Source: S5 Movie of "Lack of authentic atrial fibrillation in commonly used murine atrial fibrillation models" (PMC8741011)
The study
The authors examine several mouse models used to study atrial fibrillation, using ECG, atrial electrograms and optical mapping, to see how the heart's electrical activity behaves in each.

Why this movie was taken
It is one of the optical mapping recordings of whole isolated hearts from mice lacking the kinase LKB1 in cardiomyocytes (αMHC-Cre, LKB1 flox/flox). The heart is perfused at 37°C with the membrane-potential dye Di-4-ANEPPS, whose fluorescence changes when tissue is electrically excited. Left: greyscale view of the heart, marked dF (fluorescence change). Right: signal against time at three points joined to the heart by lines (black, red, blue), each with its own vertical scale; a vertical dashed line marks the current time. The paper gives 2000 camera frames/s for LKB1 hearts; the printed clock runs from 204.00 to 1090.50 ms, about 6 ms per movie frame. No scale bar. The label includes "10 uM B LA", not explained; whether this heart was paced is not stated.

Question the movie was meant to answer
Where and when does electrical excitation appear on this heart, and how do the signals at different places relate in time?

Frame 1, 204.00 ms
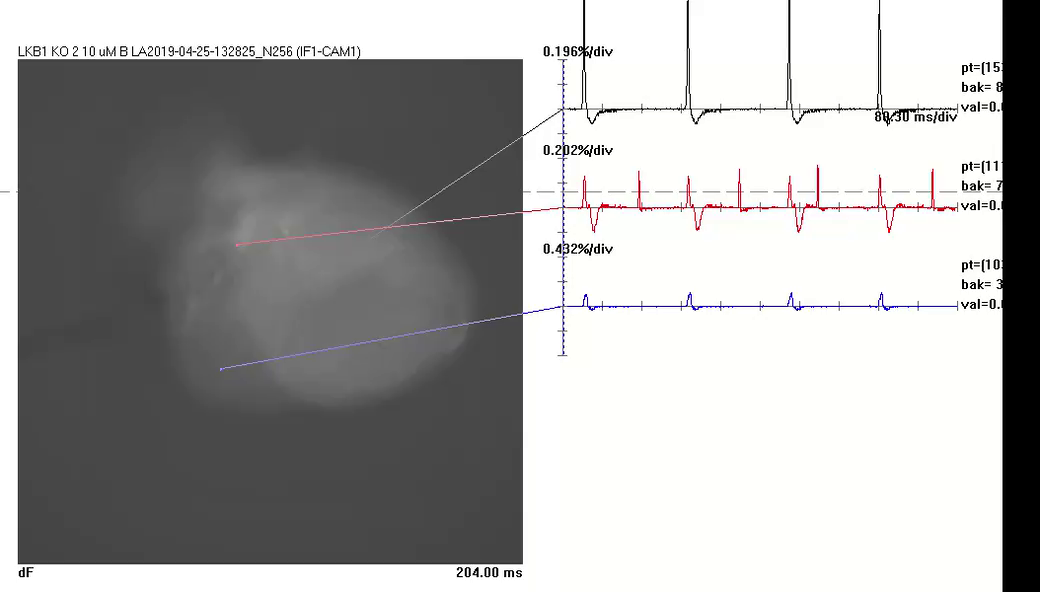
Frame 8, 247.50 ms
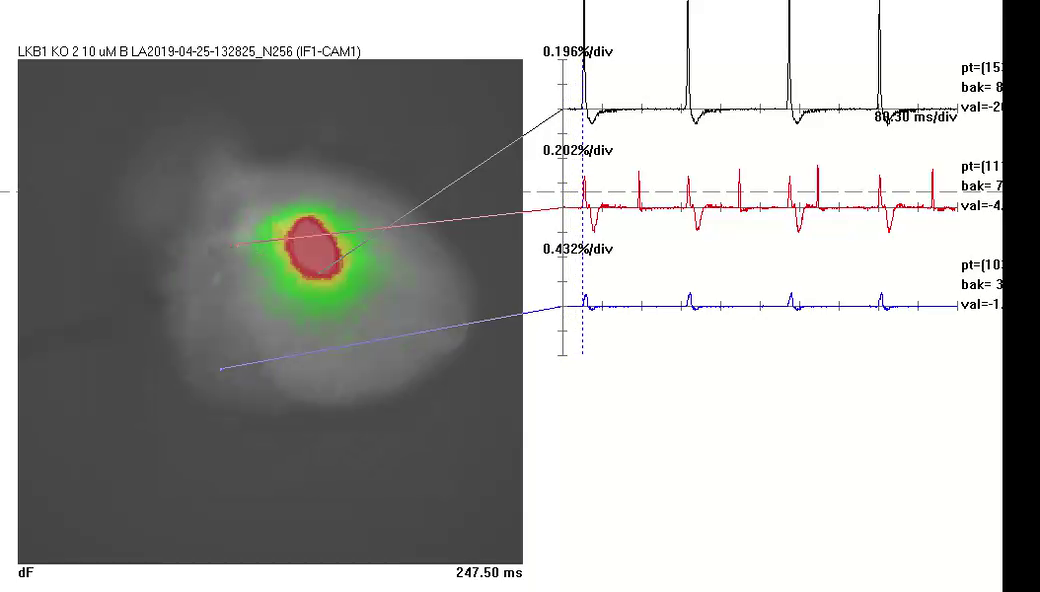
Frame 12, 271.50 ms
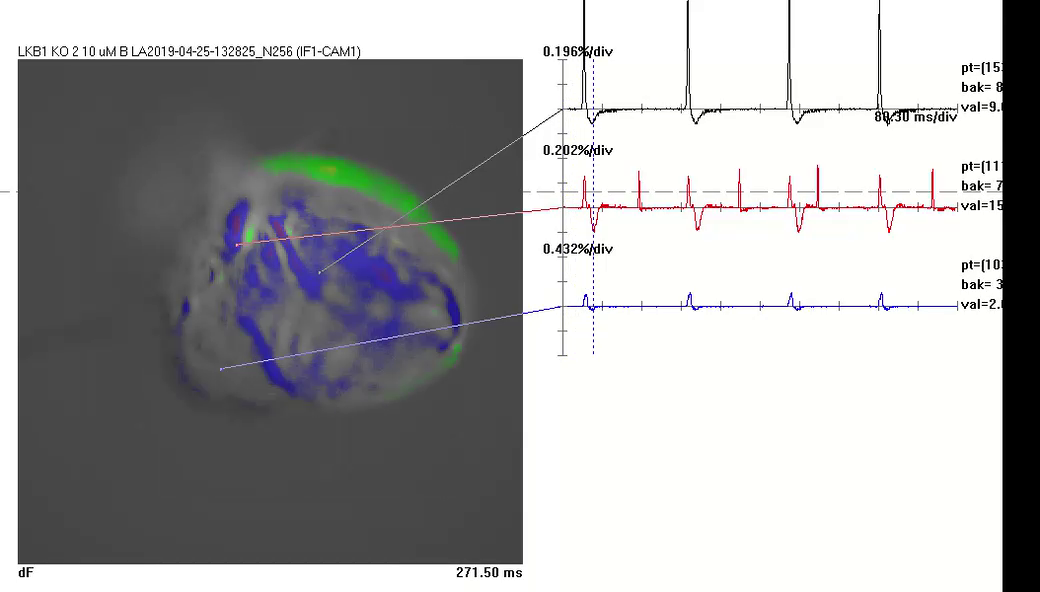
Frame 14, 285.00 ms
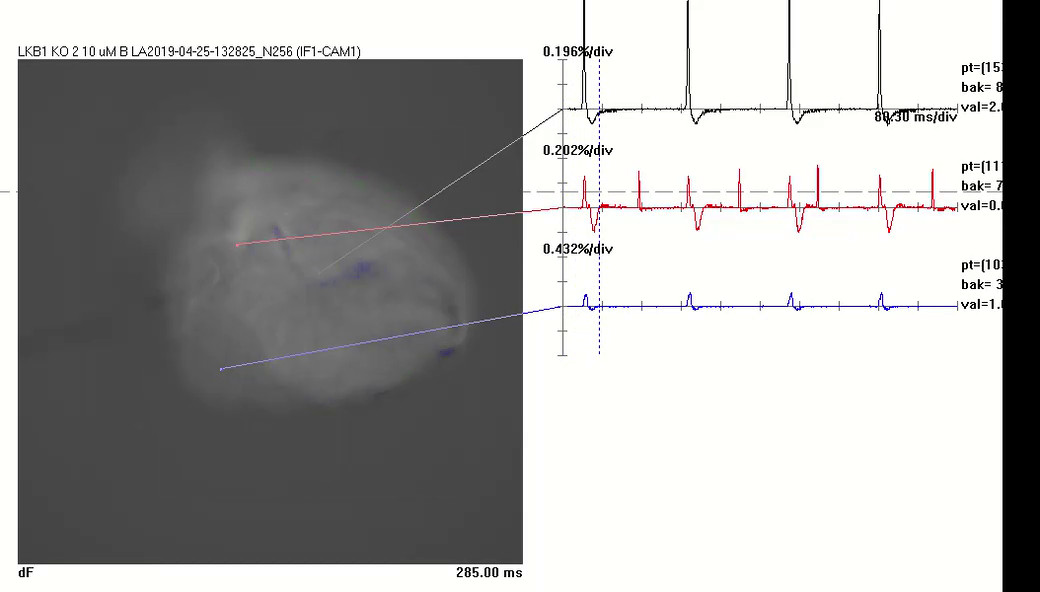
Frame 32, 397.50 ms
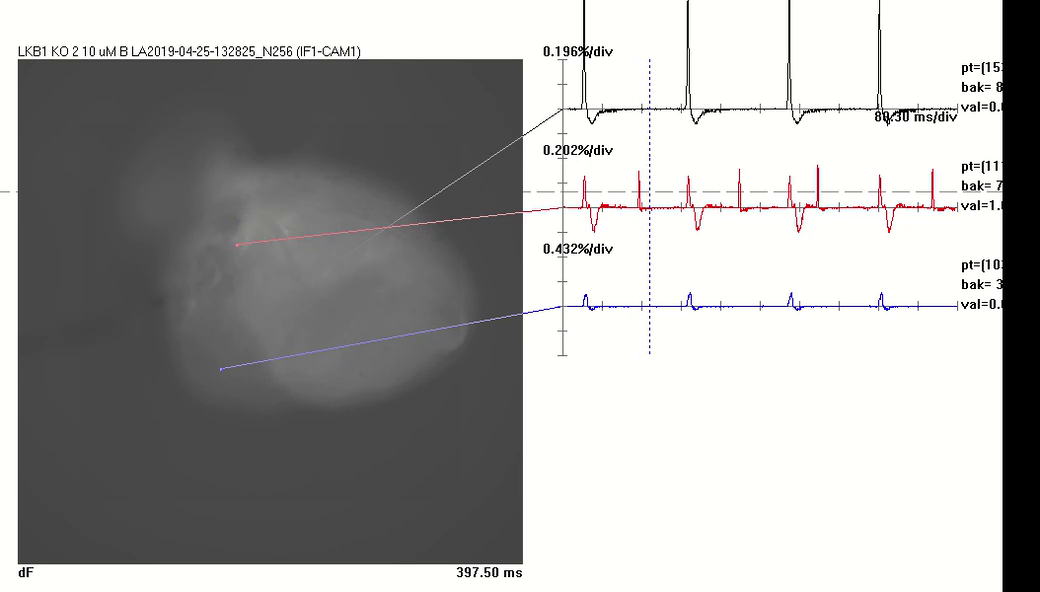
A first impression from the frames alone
Most of the visible atrium appears electrically silent, resembling partial atrial standstill. Frames show no broad wave on the basal lobes before, between or after ventricular beats, and the blue site never responds to the focal discharges. Its only signals are small and coincide with ventricular beats, so they could be scattered ventricular light (inference). If the lobe is atrial and adequately stained, the phenotype is absent or failed atrial activation, not fast disorganised activity. A surface ECG without P waves could then be mistaken for fibrillation.

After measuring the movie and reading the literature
Mutant mouse atria stay electrically silent between beats
In a heart lacking LKB1, the visible upper-chamber tissue shows no excitation wave of its own except for a tiny isolated focus, which is the atrial standstill that the paper itself reports as mimicking atrial fibrillation on ECG.

In a normal heart each beat starts in the atria, and a broad wave crosses them before the ventricles fire. The first reader noticed that no such wave appears in this LKB1-knockout heart. That is correct, in one recording of one heart.

Some checks cannot be run from these files: masking the ventricle, measuring dye loading, and pacing or recording from the lobe. So the silence is seen, while the origin of the small blue signal is inferred.

The basal lobe's trace (blue) deflects with 4 of 4 ventricular beats and with 0 of 4 independent focal discharges, staying within about one pixel of baseline. Outside ventricular activity the only basal tint is the small focus. The lobe brightens with its lower ventricular neighbour, including frame 84, when the upper ventricle is already dark. A control left-atrial point has its own early spike and then a bump timed with the ventricle, so atrial activity is visible when present, and such bumps are ordinary. Scattered ventricular light or motion is the likeliest source.

Several things count against a stronger claim. The upper-left lobe is dim, blurred and has no trace, so this movie alone cannot show it silent. The blue peak lags the clipped ventricular trace by about 5-7 ms, which weakly allows retrograde excitation. In S8, during appendage stimulation, a right-appendage patch appears in 3 of 3 cycles. In S7 and S8 the left atrium is displayed near white, and saturation was not tested.

Other movies agree. S4, by label the same heart, has only ventricular beats and focal discharges. Isolated unpaced knockout atria are active only beside the node and in nearby right atrium. Both controls have broad atrial waves. These are probably two independent knockouts, not four.

The finding is the source paper's own conclusion. It states that excitation was never detected in either atrium of knockout hearts, cites this movie for the unconducted focus, plots near-flat atrial traces in Fig 5B, shows ECGs without P waves and independent atrial signals, reports near-absent SCN5A and low CX40, and concludes that the mice have standstill and/or myopathy resembling fibrillation on the ECG. Standstill mistaken for fibrillation is also known in patients; deleting the downstream kinase AMPK gives conduction delay followed by fibrillation.

The S8 patch might be local capture, meaning excitable but disconnected tissue, or an electrode artefact. It is one preparation and not a finding about this lobe.

Verdict: real, supported, already reported; low interest as a discovery.

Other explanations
1. Poor staining or focus hides atrial activity (about 8%). For: low baseline, especially upper-left lobe. Against: the blue point resolves 12-14 px signals with about 1 px noise; unpaced isolated KO atria are also silent away from the SAN and nearby RA; paper's electrograms agree.
2. The blue signal is real atrial excitation driven back from the ventricle (about 12%). For: it lags black by about 5-7 ms (black clipped). Against: it accompanies the late-activated lower ventricle next to it and control LA has a similar bump. No test separates these fully.
3. Fast disorganised fibrillation smoothed away (under 3%). Against: flat quiet baseline; RA electrograms never fibrillatory in 7 of 7 mice.
4. Lobe not atrial (about 5%). Against: matches LA as labelled in Fig 5B and S1 Fig.
5. Drug effect of '10 uM B' (probably blebbistatin, inference; not in the Methods passages read) (about 3%). Against: no P waves in conscious mice; control labelled 'EC uncoupler' has atrial waves.

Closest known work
Nearest: PMC8741011 (source, opened): same movie, same claim, same ECG-mimicry argument. Left as new: nothing in the finding itself; only the crosstalk reading of the blue bumps and the S8 local patch are not discussed in what I read.
PMC9089788 (opened, passages): deleting atrial AMPK, downstream of LKB1, delays left atrial activation with reduced connexins/Nav1.5, then AF; it cites reduced Scn5a in LKB1-deleted hearts (Kim 2015, not opened). Differs: delay, not silence.
PMC12144944 (opened, passages): human atrial standstill misdiagnosed as AF, atria not captured by pacing. Same ECG mimicry; other species and cause.
PMC13571346 (not opened, abstract only): human partial standstill with silent areas and a preserved ridge.
PMC9220823 (not opened, abstract only): Scn1b-null neonatal mice with SAN dysfunction and AF.

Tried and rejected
A first trace digitisation used the wrong rows and was redone. The black detector in a check also picks up printed text and axis near x 563-612; only the four clipped 90 px spikes were used. The automatic reading of the S4 RA trace failed (window at the axis line); it was judged by eye from a check, on a coarse scale (0.890%/div). The S8 count ran out of memory in a check and was redone in a check. Tests for a lobe response at the focal frames found none. Searches for an earlier LKB1 optical-mapping report found only the source paper.

